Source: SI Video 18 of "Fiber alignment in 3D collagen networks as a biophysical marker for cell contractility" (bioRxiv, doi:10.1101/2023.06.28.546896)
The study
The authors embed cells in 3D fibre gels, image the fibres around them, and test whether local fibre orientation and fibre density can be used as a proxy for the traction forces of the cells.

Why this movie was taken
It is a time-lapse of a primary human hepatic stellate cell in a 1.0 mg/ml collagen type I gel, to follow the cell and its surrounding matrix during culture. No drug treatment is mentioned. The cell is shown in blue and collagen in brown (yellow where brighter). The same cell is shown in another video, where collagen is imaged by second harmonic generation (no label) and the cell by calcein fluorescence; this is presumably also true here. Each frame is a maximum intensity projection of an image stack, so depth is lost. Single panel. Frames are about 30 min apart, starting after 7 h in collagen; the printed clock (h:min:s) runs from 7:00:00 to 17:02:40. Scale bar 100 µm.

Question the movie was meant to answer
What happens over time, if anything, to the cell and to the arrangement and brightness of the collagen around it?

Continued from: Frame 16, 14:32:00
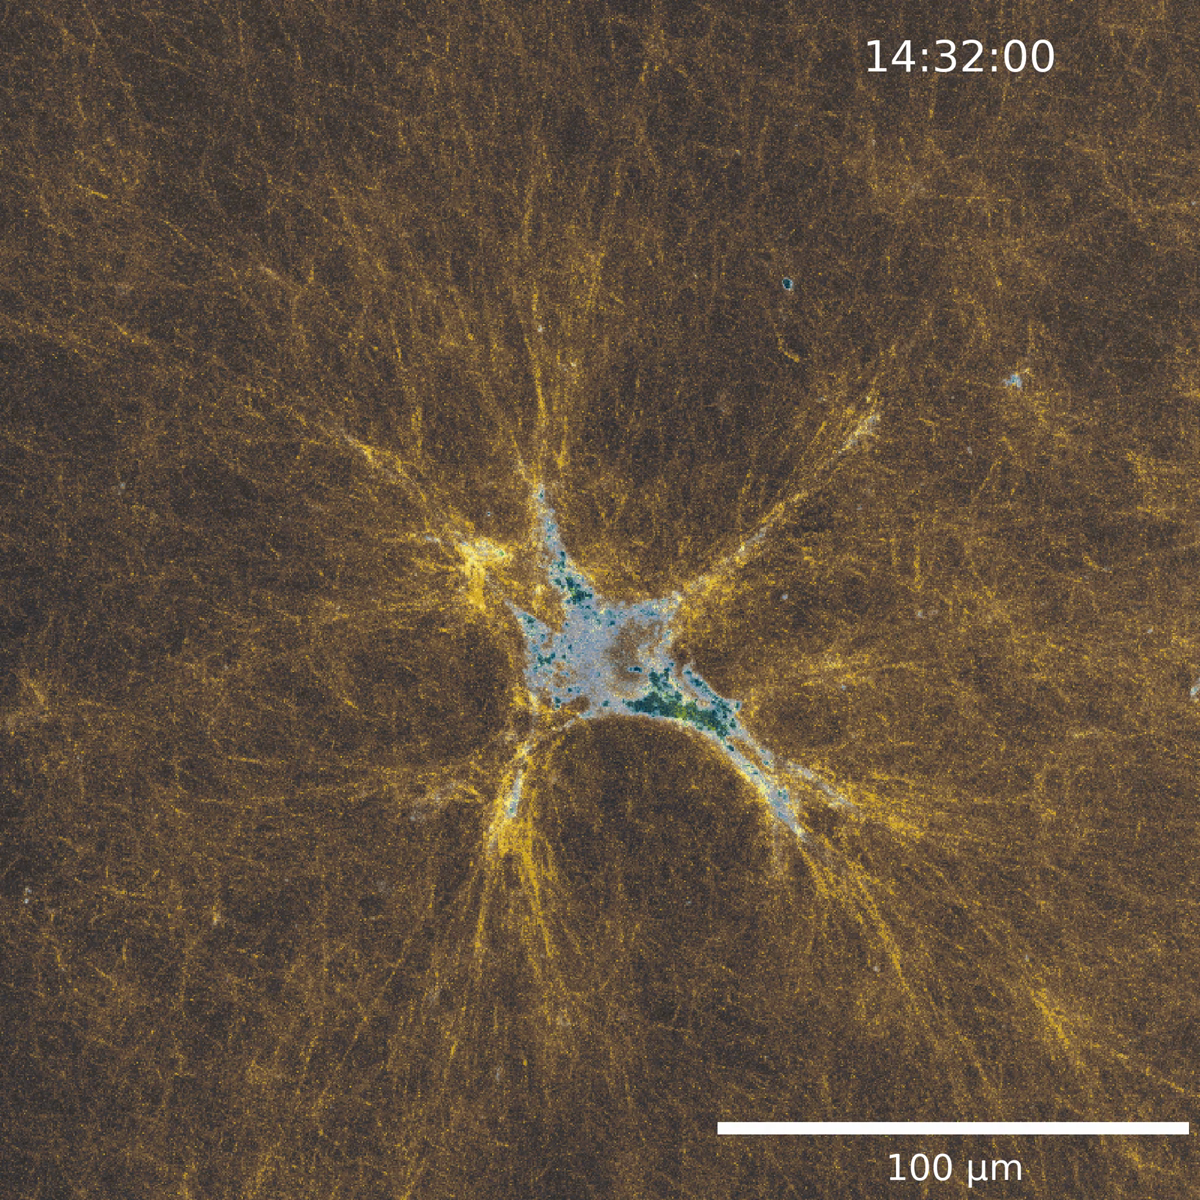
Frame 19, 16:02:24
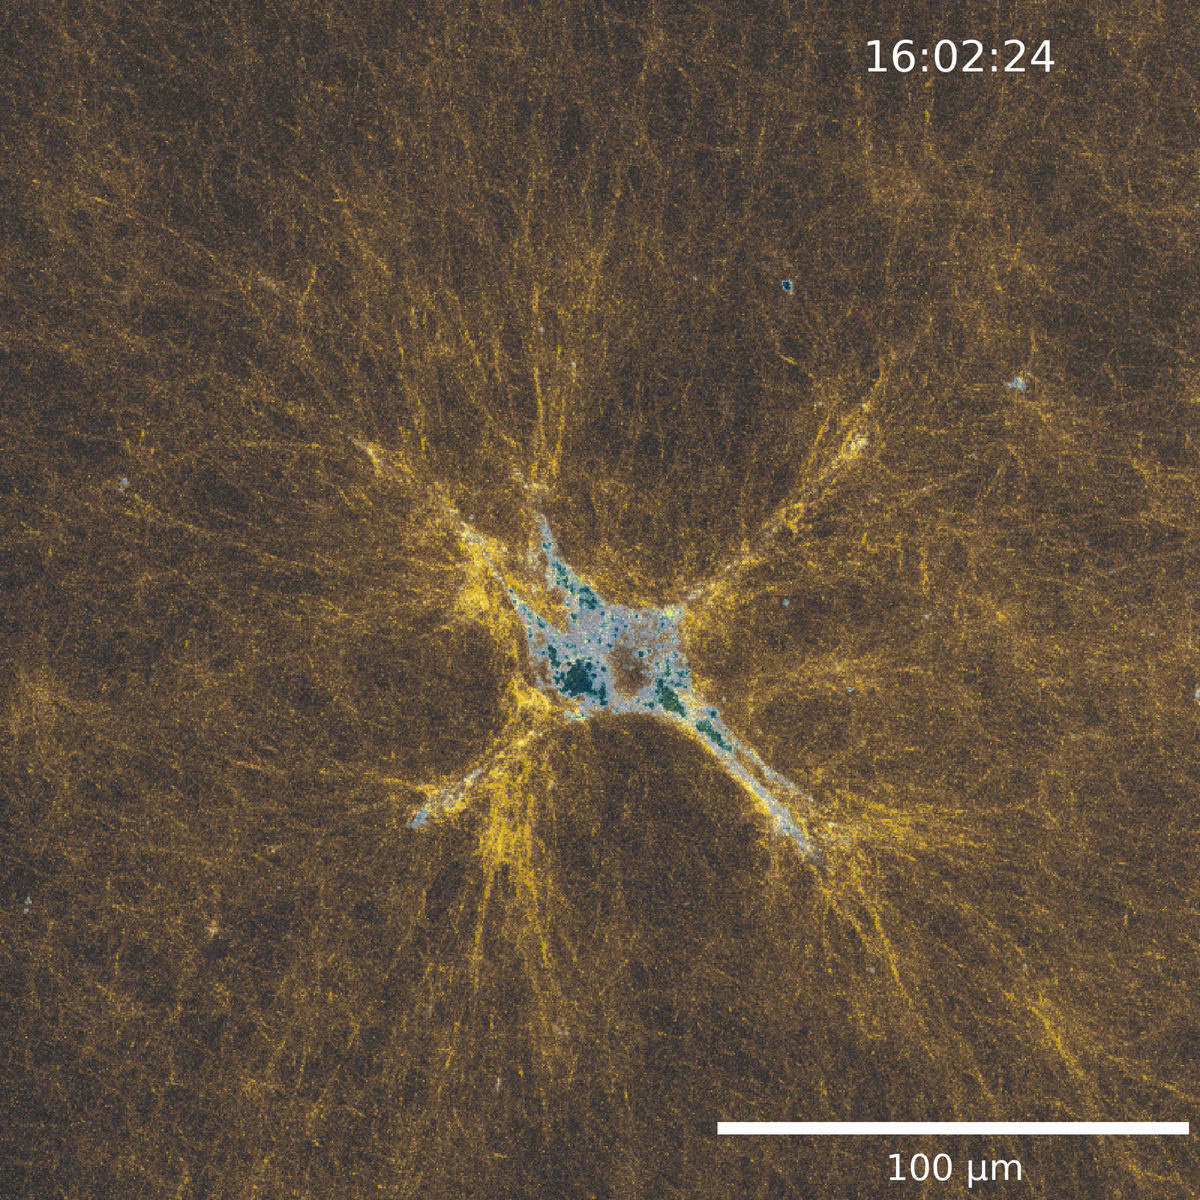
The stellate cell is redistributing its grip again, moving its lower-left hold from one collagen bundle to another. At 15:02 the process to the downward tuft is still filled through a curved neck from the lower body edge; by 15:32 it has faded and calcein fills an arm along a neighbouring strand, where a faint trace already lay. Contact guidance, or refilling of an existing thin process, would explain this speed. Calcein-dense cytoplasm gathers near the new arm's base as the lower-right arm slims, while the tuft's fibres spread and slip slightly away from the body but remain aligned, again suggesting that matrix order outlasts a local grip.

A thin calcein-filled process now visibly reaches the upper-left patch, supporting the earlier guess that the cell was holding it. The lower-right tip regains about 6 µm within its persistent fan. The uppermost arm shrinks back by about 10 µm at 15:02, then partly re-extends. The upper-right knot tightens and its brightest point lies about 3 µm nearer the cell beyond the shared shift, so this contact still works locally.

The far matrix nevertheless continues to spread: beyond a shared shift of about 1 µm, its upper and lower sides separate by another 1 µm. Local regripping therefore coexists with lower overall pull.

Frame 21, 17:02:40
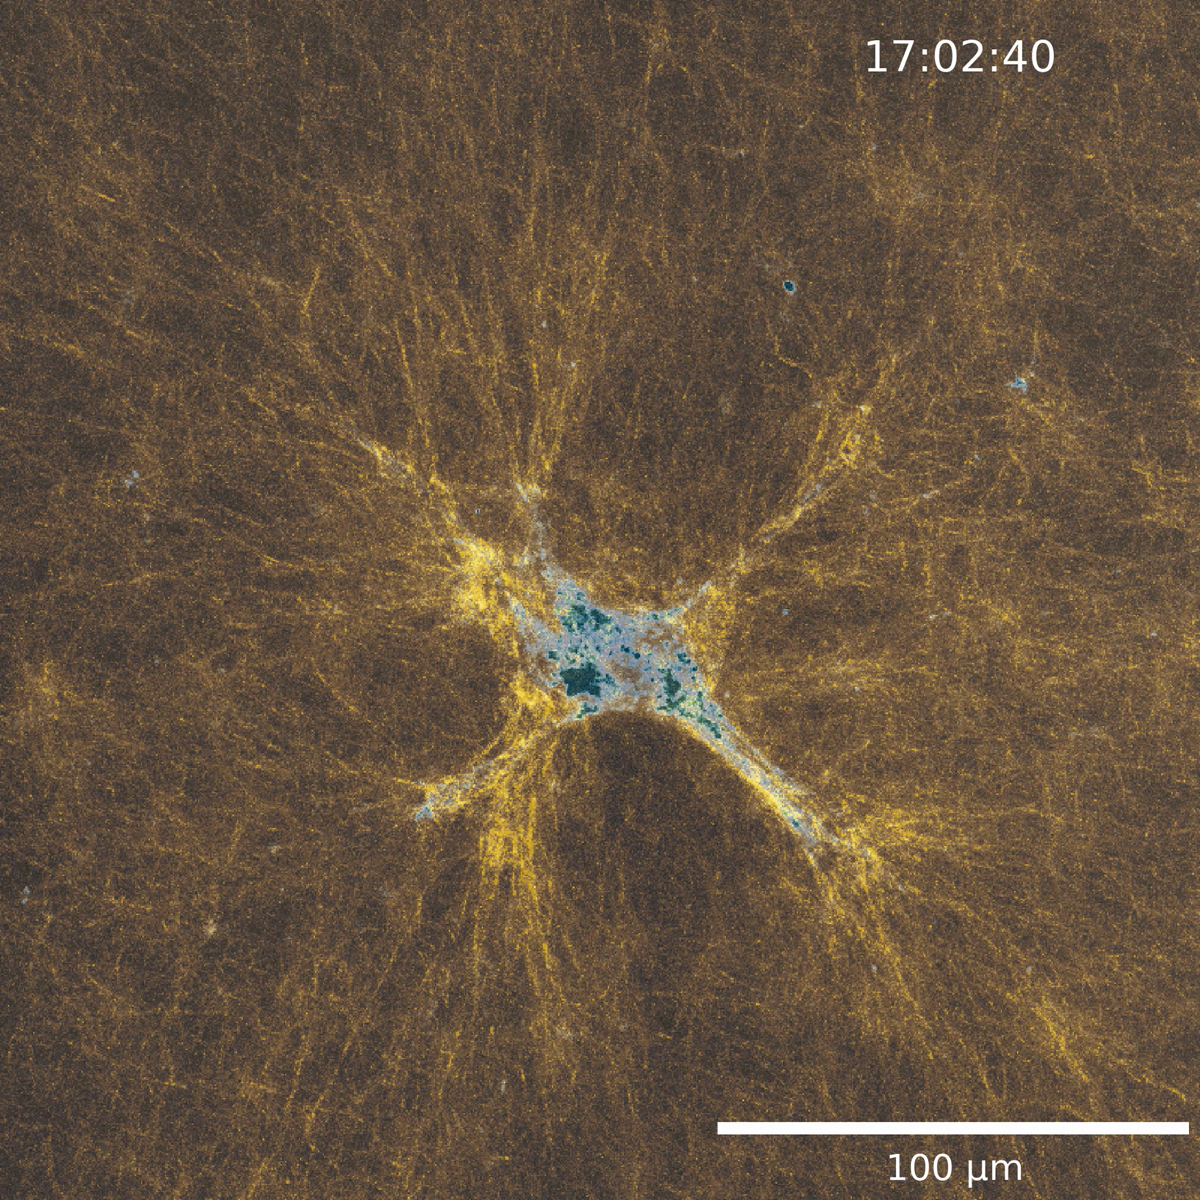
The stellate cell ends the movie in another local pulling phase, drawing cytoplasm inward while mostly keeping its grips. Dense calcein in the uppermost arm retreats about 10 µm, yet a faint process still reaches the collagen node at its former tip, perhaps as a retraction fibre. The lower-right prongs draw together and their tip shortens about 4–5 µm, while fibres gather into a knot just beyond it; the new lower-left arm backs up about 2 µm. Collagen also compacts in the upper-left patch and beside the upper-right shoulder, where a short process pushes onto the bundle, and it thins again under the concave lower edge. The whole last frame is brighter, so only these local patterns count.

The far matrix now holds nearly still: it shares a shift of about 0.6 µm, and its upper and lower sides change spacing by less than 0.5 µm. This last contraction therefore rearranges the cell and nearby fibrils without visibly deforming the distant gel.

Over ten hours, the star-shaped collagen pattern is remodelled rather than steadily intensified. Its persistence after arms withdraw and after the far matrix partly springs back suggests that alignment and density record current plus past traction.

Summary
A hepatic stellate cell probably grips collagen through integrins at its arm tips and pulls with actomyosin, drawing fibrils into line and concentrating them. By 7:00 this cell is already spread, with fibres fanning from its arms. By 8:30 the thick arms narrow and collagen condenses beside the upper-left arm. From about 10:00 it probes again along existing bundles, then changes anchors. The upper-left arm withdraws by 11:30 while the neighbouring process thickens. By 13:01 the right-hand process is a stub, calcein-dense cytoplasm lies toward the lower-right arm, and a strong fibre fan has formed ahead of it. Between 8:30 and 13:01 the far matrix above and below the cell converges by about 6 µm, then reopens by about 3 µm by 16:02 as the cell eases its overall pull. Calcein fades from the downward lower-left tuft as an arm fills on an adjacent strand at 15:02–15:32. The cell ends at 17:02 with a compact body, a long lower-right arm and dense collagen at several contacts. Cycles of protrusion and pulling thus move contacts around and remodel the surrounding collagen star.

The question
Partly answered. The cell changes from broad arms to a more compact body with shifting thin arms. Collagen becomes more bundled and brighter locally at contacts: the upper-left patch (8:30 onward), the lower-left tuft (10:00 onward) and the lower-right fan (13:01–17:02). Fibres 50–90 µm away become only slightly more radial, and the change is not uniform: the upper-right knot forms, loosens and tightens, and the right-hand bundle disperses. The gel converges on the cell and then partly recoils, once a shared shift of several µm is removed; this occurs mainly along one axis, and projection hides depth. It fits rising then falling pull, but force and the undeformed gel were not recorded, so traction is not established. Brightness is an imperfect measure of density, because display level varies and second harmonic signal (if used) depends on fibre orientation.

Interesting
1. Collagen may carry a memory of earlier arms. The late lower-left arm (15:32–17:02) lies close to the path of the arm present at 7:00, where strands had remained. In other cells, fibre remodelling by a single cell reinforces its own direction of migration [PMC8956187]. Moderately sure of the overlap, unsure it guides regrowth. Test: align gels magnetically or cut the strand by laser, then score where arms regrow.

2. Alignment and far-field pull come apart. The matrix gives back roughly half its convergence after 13:01, yet the fans and the lower-left bundles stay, while the right-hand bundle disperses. This could mean plastic versus elastic deformation, as seen in other collagen gels [PMC5635002], or hidden thin tethers. Moderately sure. Test: label the membrane, then relax the cell with blebbistatin or lyse it, and measure recovery.

3. Collagen under the concave lower edge clears and partly returns. Its signal falls from about the distant level at 7:00 to a third of it at 10:00–12:30, recovers to over 80% by 15:32, and dips again by 17:02. The timing follows pull and recoil, so displacement or reorientation of fibrils explains it better than degradation alone. Fairly sure of the pattern, less of the cause. Test: track embedded beads in 3D, use fluorescent collagen, and inhibit matrix metalloproteinases.

